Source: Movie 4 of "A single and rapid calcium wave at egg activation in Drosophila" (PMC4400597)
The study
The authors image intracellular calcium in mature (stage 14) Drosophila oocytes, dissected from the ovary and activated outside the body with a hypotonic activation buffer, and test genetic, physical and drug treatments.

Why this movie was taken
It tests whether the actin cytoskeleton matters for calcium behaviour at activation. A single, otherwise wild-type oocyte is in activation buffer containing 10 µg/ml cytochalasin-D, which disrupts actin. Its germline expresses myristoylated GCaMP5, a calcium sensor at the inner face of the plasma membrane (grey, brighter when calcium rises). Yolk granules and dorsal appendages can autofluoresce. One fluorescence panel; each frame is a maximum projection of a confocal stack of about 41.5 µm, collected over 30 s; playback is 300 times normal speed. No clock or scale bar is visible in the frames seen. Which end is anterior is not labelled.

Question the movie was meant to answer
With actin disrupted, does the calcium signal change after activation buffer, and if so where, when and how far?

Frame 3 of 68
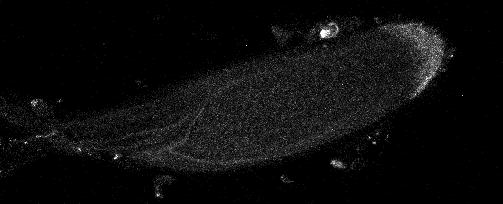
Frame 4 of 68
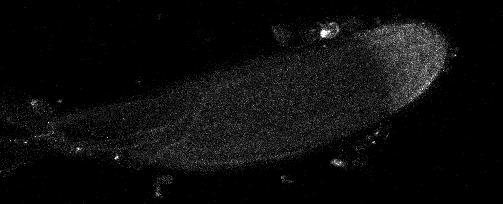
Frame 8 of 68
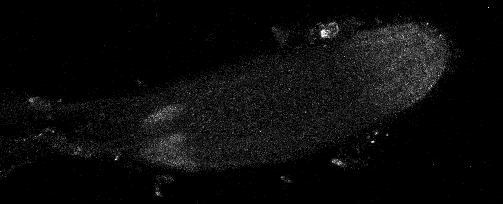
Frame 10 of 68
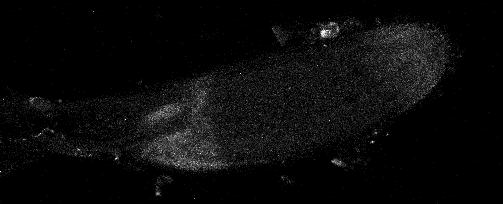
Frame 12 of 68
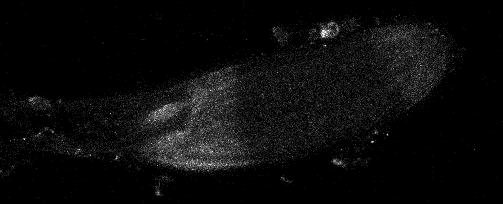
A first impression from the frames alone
Two waves from opposite poles both fail, leaving a silent middle-to-posterior band. Seen: the posterior domain reaches about 30% of the cell and the anterior domain about half. Both then clear, and roughly a fifth of the cell between them never visibly brightens. The second front stops before it reaches membrane used by the first wave, so a simple refractory zone left by the first wave does not directly explain the stop. According to the notes, the untreated eggs in the same study fill completely. Inference: actin disruption spares initiation and clearance but weakens propagation, for instance through membrane tension, channel clustering or store position. Alternatively, a diffusible inhibitor or store depletion extends beyond the visible first domain.

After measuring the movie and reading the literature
Two calcium waves stall, leaving a silent band
In one fly egg treated with an actin-disrupting drug, a calcium wave starts at each end, both stop and fade, and about a fifth of the imaged length between them never lights up; the source paper already reports both failed waves and shows the gap.

A mature fly oocyte in activation buffer normally shows one calcium rise that fills the cell and clears. Three tests that the causal claim needs cannot be run here: a solvent-only egg, a challenge to the silent band, and an actin marker. There is one treated egg.

In that egg the observation holds. A posterior wave appears at frame 3, stops near 0.71 of the length by frames 6-7 and retreats. An anterior wave starts at frame 7, stops near 0.50 at frame 19 and clears by about frame 26. The band between is 0.21-0.22 of the length on 5 of 5 axes, and departs from a smooth decay by at most 5% dF/F, against more than 300% near both poles. This applies to the imaged face, since the 41.5 um stack omits the far side.

All 3 untreated movies fill. Their lowest peak response over 0.10-0.95 is 1.57, 2.06 and 3.47 dF/F. I first read the slowing front and shortening signal as further marks of the drug. The controls speak against that: fronts slow in Movies 1 and 2, and duration falls from 540 to 132 s in Movie 2. What remains distinctive is that amplitude falls to nothing.

The first reader is right that membrane left refractory by the first wave does not directly explain the second stop, because the band was not visibly excited. A spreading inhibitor or store depletion is not excluded, but the first wave stopped without any earlier wave. 'Spares initiation and clearance' is too broad: clearance comes early here, and the paper's 21/24 includes complete loss of the wave. The drug is the likely cause because of published counts (21/24; 28% against 82% full waves), not because of this movie. Even so, 18% of buffer-only eggs are not full, latrunculin A had no significant effect and phalloidin also blocked waves. The mechanism is untested.

The finding is in the source paper. Fig. 6C shows this egg with both fronts marked and the dark gap visible. Legend, text and movie caption describe premature retraction and the failed anterior wave. Later work defines early-recovering partial waves and repeated attempts without the drug. Only the gap's measured width and the loss of amplitude in one egg are left as new, which is of low interest. Scoring gaps in many treated and solvent-only eggs, with uncaging in the band, would decide the rest.

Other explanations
1. Ordinary partial wave, unrelated to the drug. For: 18% non-full in buffer alone; partial waves and repeated failed attempts are described without drug and rise with osmolarity; buffer spread under oil was uneven. Against: published counts with the drug; 0 of 3 untreated movies show it, but those may be selected examples. Likelihood 0.2.
2. Inhibitor or store depletion spreading beyond the first visible domain. For: the second front stops 0.21 lengths short of the first domain. Against: the first wave stopped with no earlier wave to inhibit it. Not excluded; no perturbation data. Likelihood 0.05. Simple refractoriness of used membrane does not directly explain the stop, since the band was not visibly excited.
3. Imaging artefact. For: shallow stack, one outline change, far side unseen. Against: gap stable over thresholds, strips and 5 of 5 axes; both domains visible in the same stack. Likelihood 0.05.
4. Lack of sensor in the band. Against: its resting signal matches neighbours. Weak test, because yolk autofluorescence adds to that signal. Unlikely.

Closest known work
Nearest: PMC4400597 (opened, source): same egg, same two failed waves. Left over: only the gap width.
PMC7044060 (opened): scores full, partial and no waves with cytochalasin D (28% full, n = 35), phalloidin (32%, n = 35), latrunculin A (72-75%, n = 20, not significant) and buffer alone (82%). This already does most of the first reader's proposed check; no solvent-only arm or gap map in the passages read.
PMC8331238 (opened): partial wave starts at a pole, does not cross and 'recovers prematurely'; some eggs try several times. Differs: no actin drug and no two-pole gap in the passages read.
PMC7252351 (opened): cites partly propagated waves after IP3R knockdown (Kaneuchi et al. 2015, not opened) and initiation through Trpm. Differs: genetic, not actin.

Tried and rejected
- My own earlier claim that slowing and shortening with distance mark the drugged egg: rejected after running the same measure on controls. Slowing appears in Movies 1 and 2, shortening in Movie 2.
- Whole-mask coverage: rejected because appendages and debris give 0.64 even for filling Movie 1.
- Threshold 3 for anterior frames 7-9: contaminated by resting signal.
- dF of 0.6 at 0.60 and 0.39-0.61 at 0.6-0.7: early baseline decay and posterior edge, not a response in the band; the fitted residual was used.
- First axes for Movies 2 and 3 ran beyond the in-focus cell body; axes were re-placed. The posterior-front trace in Movie 3 merges with lateral domains and was not used.

